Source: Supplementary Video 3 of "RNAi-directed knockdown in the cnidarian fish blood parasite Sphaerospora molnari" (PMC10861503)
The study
The authors isolate blood stages of S. molnari, a myxozoan (parasitic cnidarian) of common carp, and keep them in short-term culture. They soak them in double-stranded RNA (dsRNA) against one of two unusual actin genes, ACT1 or ACT2, and examine gene expression, protein and cell movement. Each parasite is a primary cell with secondary cells inside it. Earlier work described folds of the primary cell's membrane and linked ACT1 to cell movement.

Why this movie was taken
It is a control. The parasites were soaked in dsRNA against GFP, a gene Myxozoa lack, and filmed after 48 h. Companion movies show ACT1 dsRNA and untreated cells at the same time. Live, label-free, single-panel greyscale view of many cells in a 96-well plate; inverted light microscope, 40x objective. The methods give 29.97 frames per second and 60 s in total; no clock is printed and many frames are repeats, so exact timing is uncertain. Scale bar 5 µm. The VEED.IO mark and corner 'Reset' box are software overlays.

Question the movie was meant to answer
How do the shape, surface and movement of the cells behave over time after exposure to non-target dsRNA?

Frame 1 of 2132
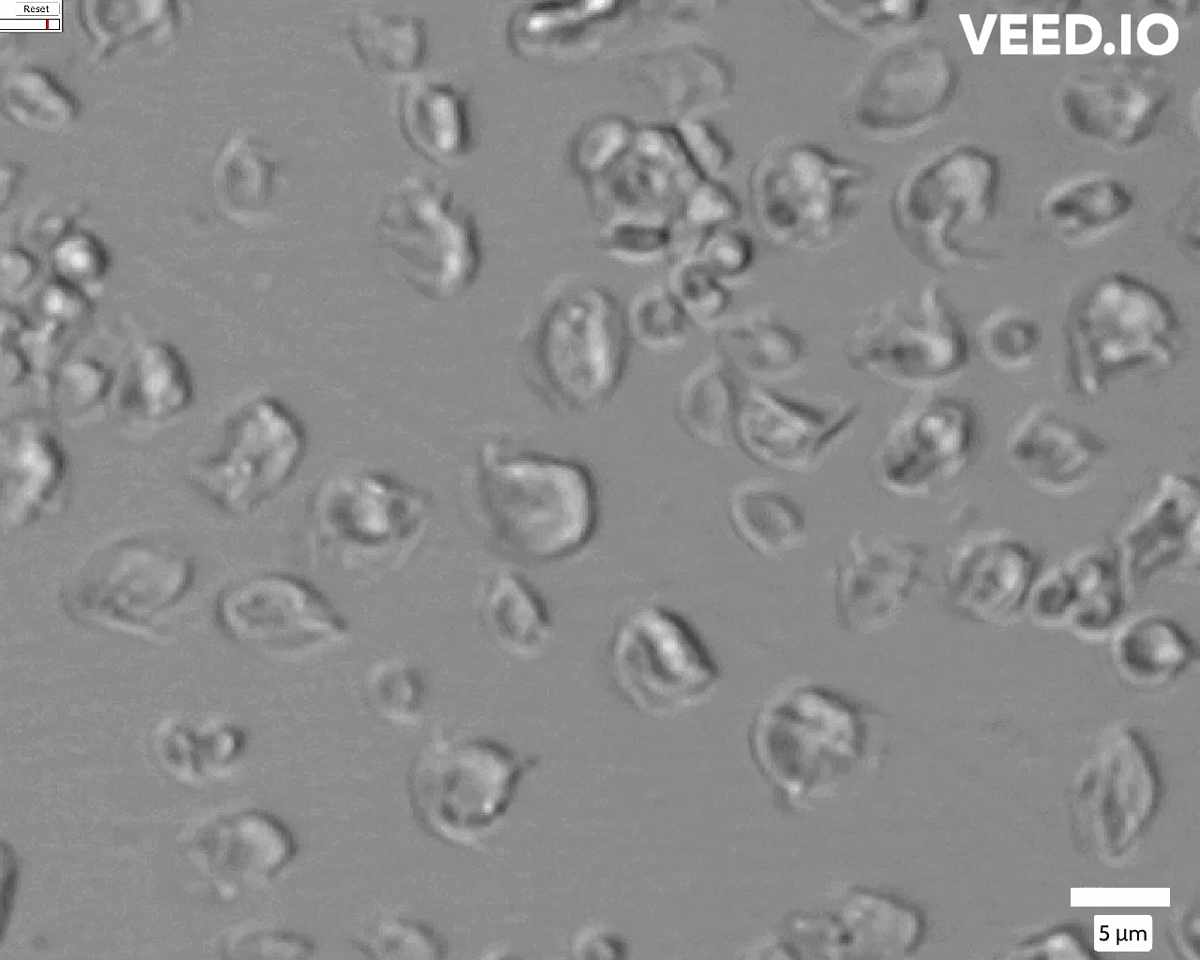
These are blood stages of *S. molnari*, a cnidarian reduced to a few cells: an outer primary cell encloses secondary cells. In earlier work, folds of the primary cell's membrane gave the impulses that turn the cell on the spot, and actin and myosin inhibitors both disrupted the movement (PMC5159882). Actin filaments growing and turning over beneath the membrane probably push the folds out and reshape them. Such movement may help the parasite avoid host immune cells, though this movie cannot test that.

GFP dsRNA has no matching transcript here, so it should leave ACT1 in place. The control therefore asks whether soaking, exposure to foreign RNA and 48 h in culture are enough by themselves to alter the surface or stop movement. The companion ACT1 movie is described as losing axial motility while still forming folds, so turning matters here as much as folding.

At the start, many parasites hold polarised, uneven shapes that suggest an active cortex. Several taper to a point, one near the centre draws its margin into two sharp horns, and others carry thin flaps or pale skirts around a denser body. The rounded internal outlines are probably secondary cells, but without a label they could also be vacuoles or folds seen face-on. The smaller cells, roughly 3–4 µm across by the scale bar, match the two-celled stages of 2.4–4 µm that dominate carp blood (PMC8833907); the small balls and clumps among them could be failing or released cells, or host cells. Whether the folds are moving cannot be judged from one frame.

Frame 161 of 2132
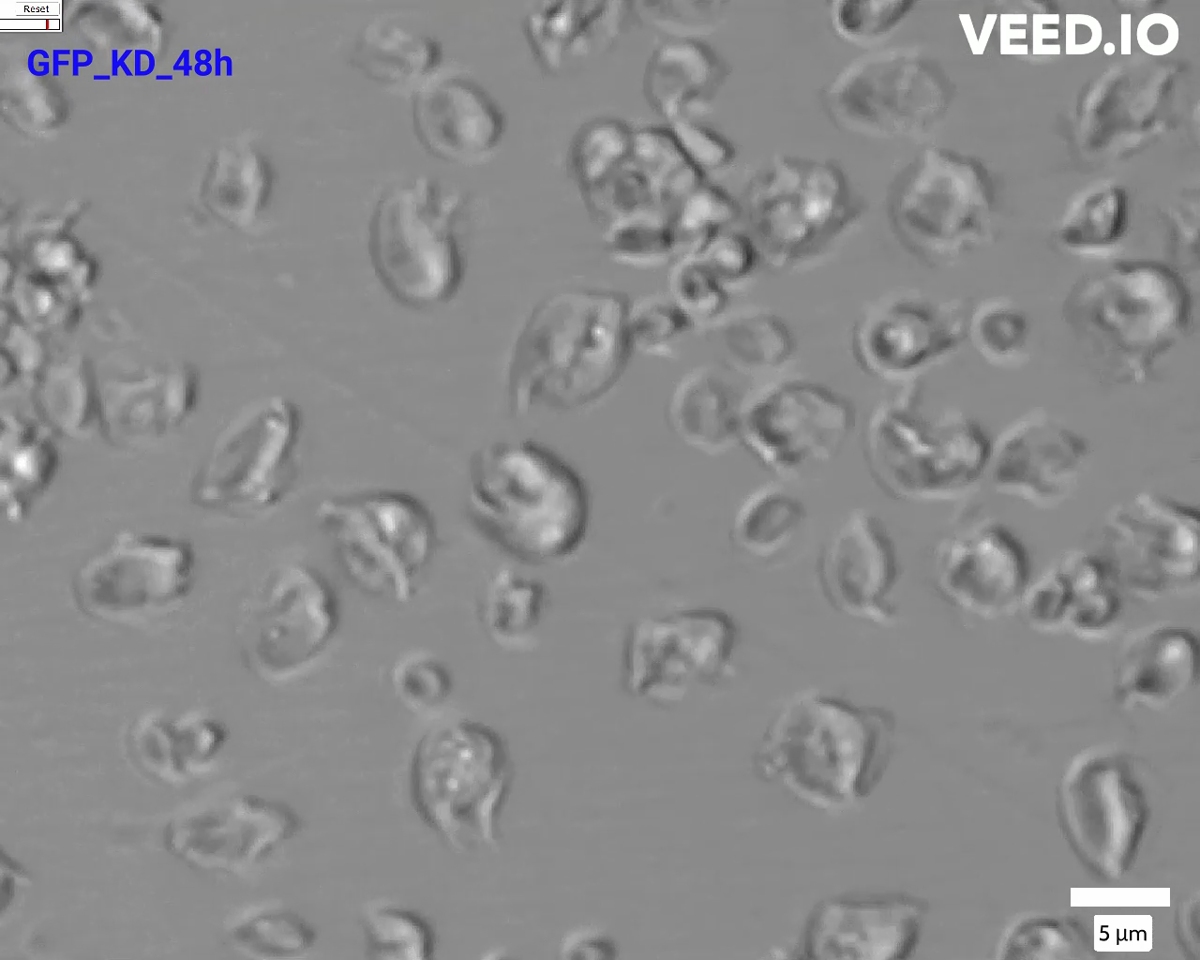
The parasites are strongly motile: their primary cells keep remodelling their surface and turning, but travel little. The central two-horned cell has drawn in both horns and rounded up around a curved inner ridge, probably a fold seen face-on. Below it, a cell has exchanged its side spike for a two-pronged tail, and the cell with the long hooked tail now carries only short points. These reversals suggest rapid cycles of actin assembly and disassembly that push folds out and withdraw them, although actin itself is not visible here. The lens-shaped cell beside the scale bar swings its long axis from upright to level and back, so whole cells turn as well as fold.

Flow or focus drift would affect neighbours alike, yet they reshape differently, while a small round cell, a three-lobed group and the core of the large clump barely change. Staying on the spot is normal for this movement, which turns the cell in suspension and needs no grip on a surface (PMC5159882), so little travel is not a sign of damage. So 48 h of non-target dsRNA has not stopped movement, though comparing its vigour requires the untreated cells.

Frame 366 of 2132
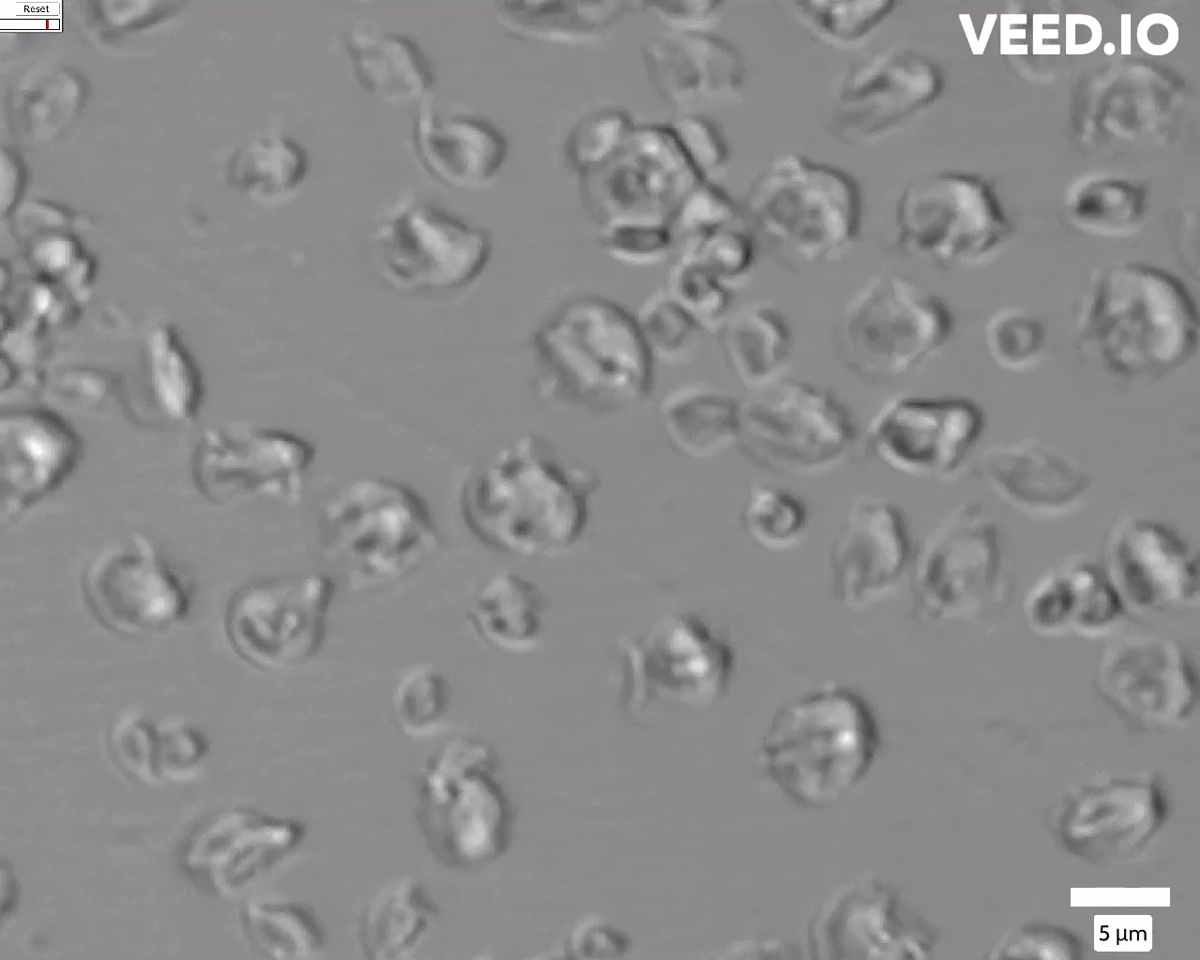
The parasites sustain their motility: nearly every large primary cell goes on extending and withdrawing folds, with no sign of slowing and little net travel. The central cell, which had rounded up, raises short points again and now bears knobs on its upper margin, so its smooth phase was a pause within repeated cycles. The two-pronged cell below it draws out into a spindle, rounds up, then pinches into a two-lobed form. Near the clump's far side, a large cell swings a thin tail from its lower edge round its flank before losing it.

Several cells keep one margin smooth while folds work the opposite one, suggesting protrusion is locally polarised for a time, probably by uneven actin assembly. Rotation can also carry a fold out of view, and earlier work found folds on all sides and no fixed leading edge (PMC5159882). Some small cells also change outline, so small size alone does not mark failing or host cells. One small round cell stays almost unchanged, arguing against flow as the cause. Fold formation by itself says little about ACT1, because ACT1-knockdown cells are reported to keep folding while losing axial movement; the continued turning is the more telling sign.

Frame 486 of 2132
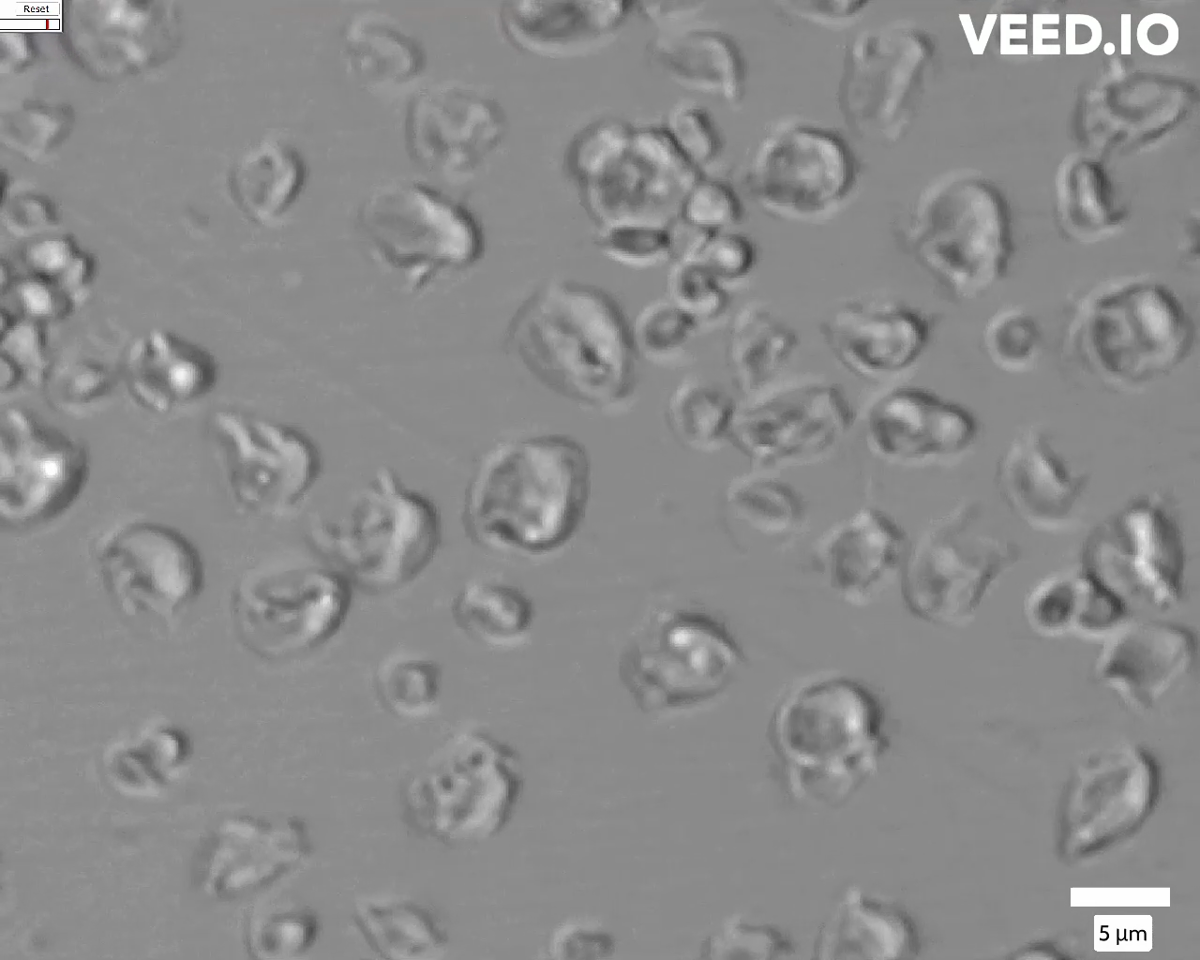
The parasites keep cycling between folded and smooth surfaces, each on its own schedule. The central cell bristles with short points around much of its margin, then draws them in and becomes a smooth oval again, its second smooth phase in the movie. Meanwhile, a large cell beyond the main clump gathers one side into a long hooked tail, holds it briefly, then shortens it and rounds up. The formerly two-lobed cell smooths, raises a single horn, then replaces it with scattered knobs.

With neighbours out of phase, a shared trigger in the medium is unlikely; each primary cell probably controls its own cortex. Because extended folds disappear without visible membrane loss, the cell probably reuses the same surface, with actin assembly pushing folds out and disassembly or contraction withdrawing them; in earlier tests a myosin inhibitor also disrupted this movement (PMC5159882). One small compact cell becomes a pale lens shape, which could be a flattened cell tumbling rather than reshaping. The clump's core and the small round cell stay nearly fixed, while the two-lobed pair at the far side of the field rolls from side by side to a tilted, overlapping pose without making folds, probably a passive roll.

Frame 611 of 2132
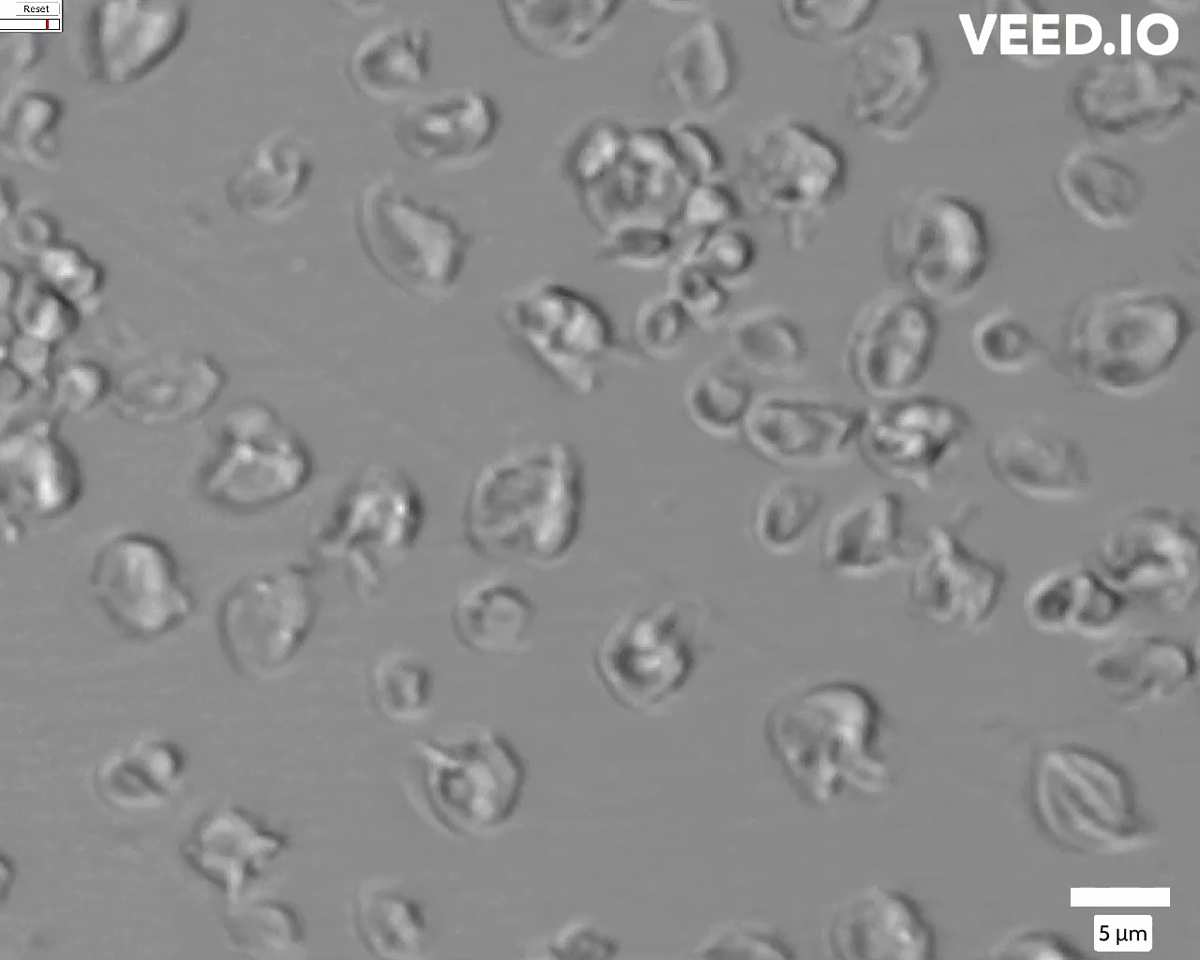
The parasites keep folding and unfolding at no obviously lower pace, and fold formation now shows clear local polarity. The smooth oval cell just below the central clump contracts into a compact, dense body, trails a ragged flap, narrows it to a single tail, then broadens it into a wedge. Another large cell, toward the scale bar, keeps a smooth dome while fringes come and go along its opposite side. Actin assembly is probably concentrated on that side for these few seconds, although the oblique contrast darkens the same rim of every cell and exaggerates how smooth the dome looks.

Among the crowded cells to the right of the clump, a cell that begins this interval two-lobed becomes broad and smooth, develops a straight ridge across its face, then crumples into several ridges. Such short-lived ridges are more likely surface folds seen face-on than secondary cells, which should persist. A nearby small cell passes through bar, triangular and lens shapes, suggesting reshaping as well as tumbling. The lone round cell stays nearly fixed, so flow is not driving its neighbours; non-target dsRNA still leaves active motility, whatever its strength relative to untreated cells.

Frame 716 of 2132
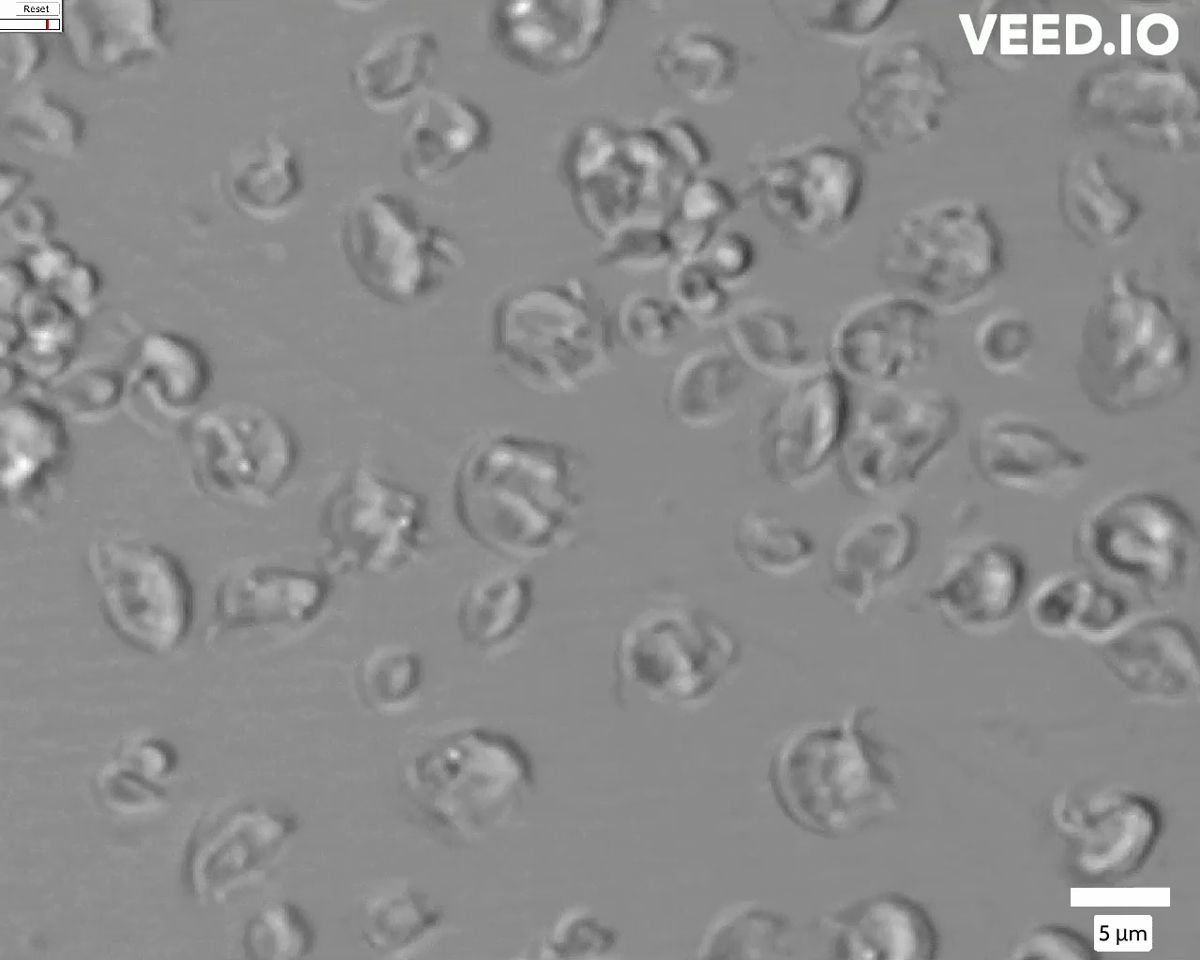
The parasites keep their folding cycle going, and one cell now shows the turning that the folds are thought to drive. The domed cell toward the scale bar first bears fringes low on one flank, narrows them to a spike, then ends with a thin horn near its top. Its smooth margin moves round in the same sense, from the upper side to the far flank, so dome and folds stay roughly opposite. That is what a cell turning by about a quarter-turn as one body would show, although a shift of actin assembly through the cortex could add to it. The cell right of the clump keeps a dome with a thin skirt, then becomes knobbly across most of its face, so its polarity probably is not permanent.

Two cells bend as well as fold: one near the scale bar goes from a ridged lens to a hook, and a flat, pale cell beside the far clump compacts and curls. Uneven cortical contraction may cause this. Crowded neighbours below the clump touch and keep reshaping, so contact does not halt motility.

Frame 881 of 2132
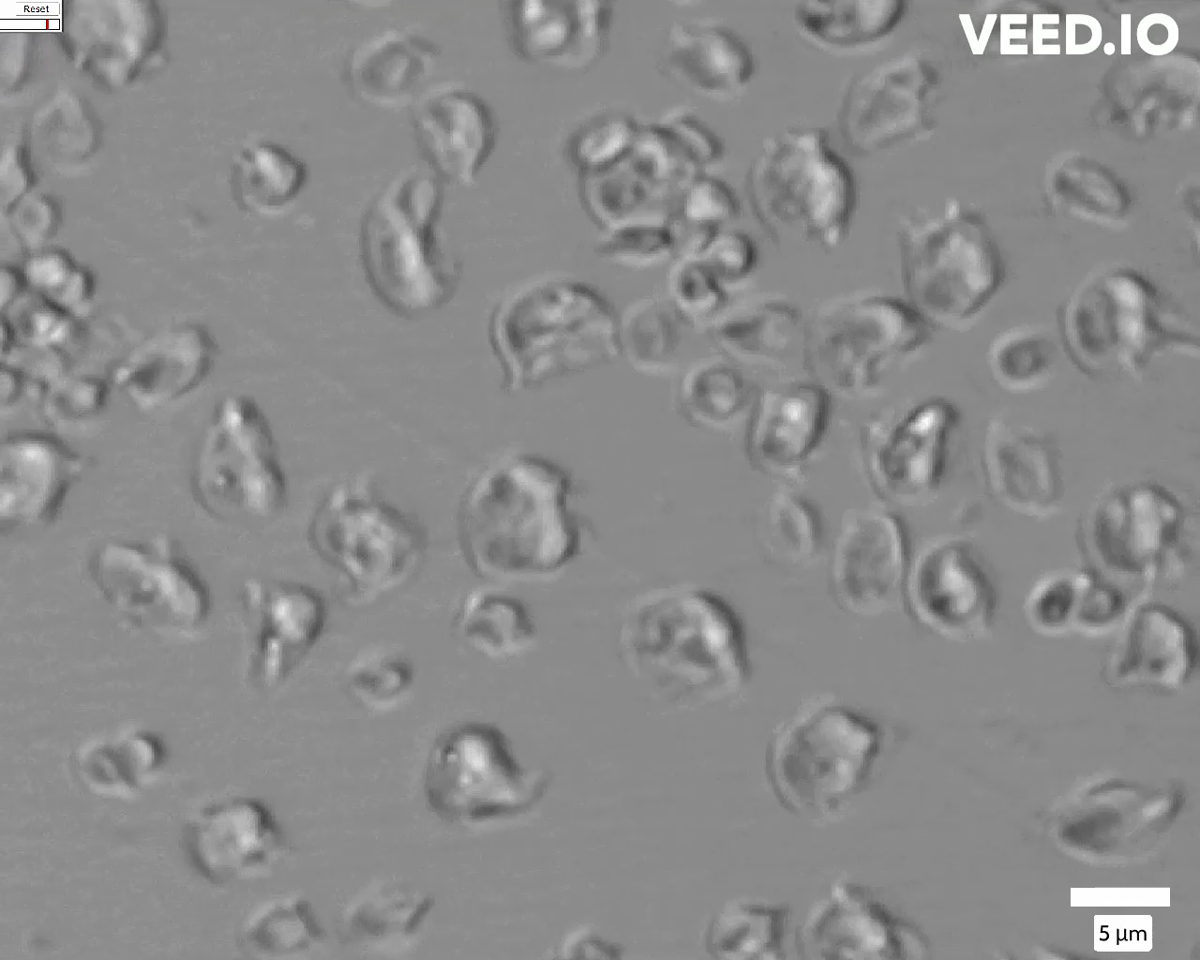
The parasites now show how separate folds can give way to one larger protrusion. The large cell left of the domed cell near the scale bar bristles with short spikes, contracts into a compact body with several arms, then curls and ends with a single tail. At the field's far edge, right of the lone round cell, a knobbly cell smooths, raises a point and lengthens it into a long tail. Folds probably merge, or one grows as others withdraw, with actin assembly concentrated at one site.

Compaction is reversible: the cell just below the clump shrinks into a dense body, then spreads into a helmet-like dome with pointed corners. The hooked cell near the scale bar also straightens into a ridged lens. Crowded cells below the clump separate while still reshaping, so their contact was not firm adhesion. Non-target dsRNA still leaves both large deformations and recovery intact.

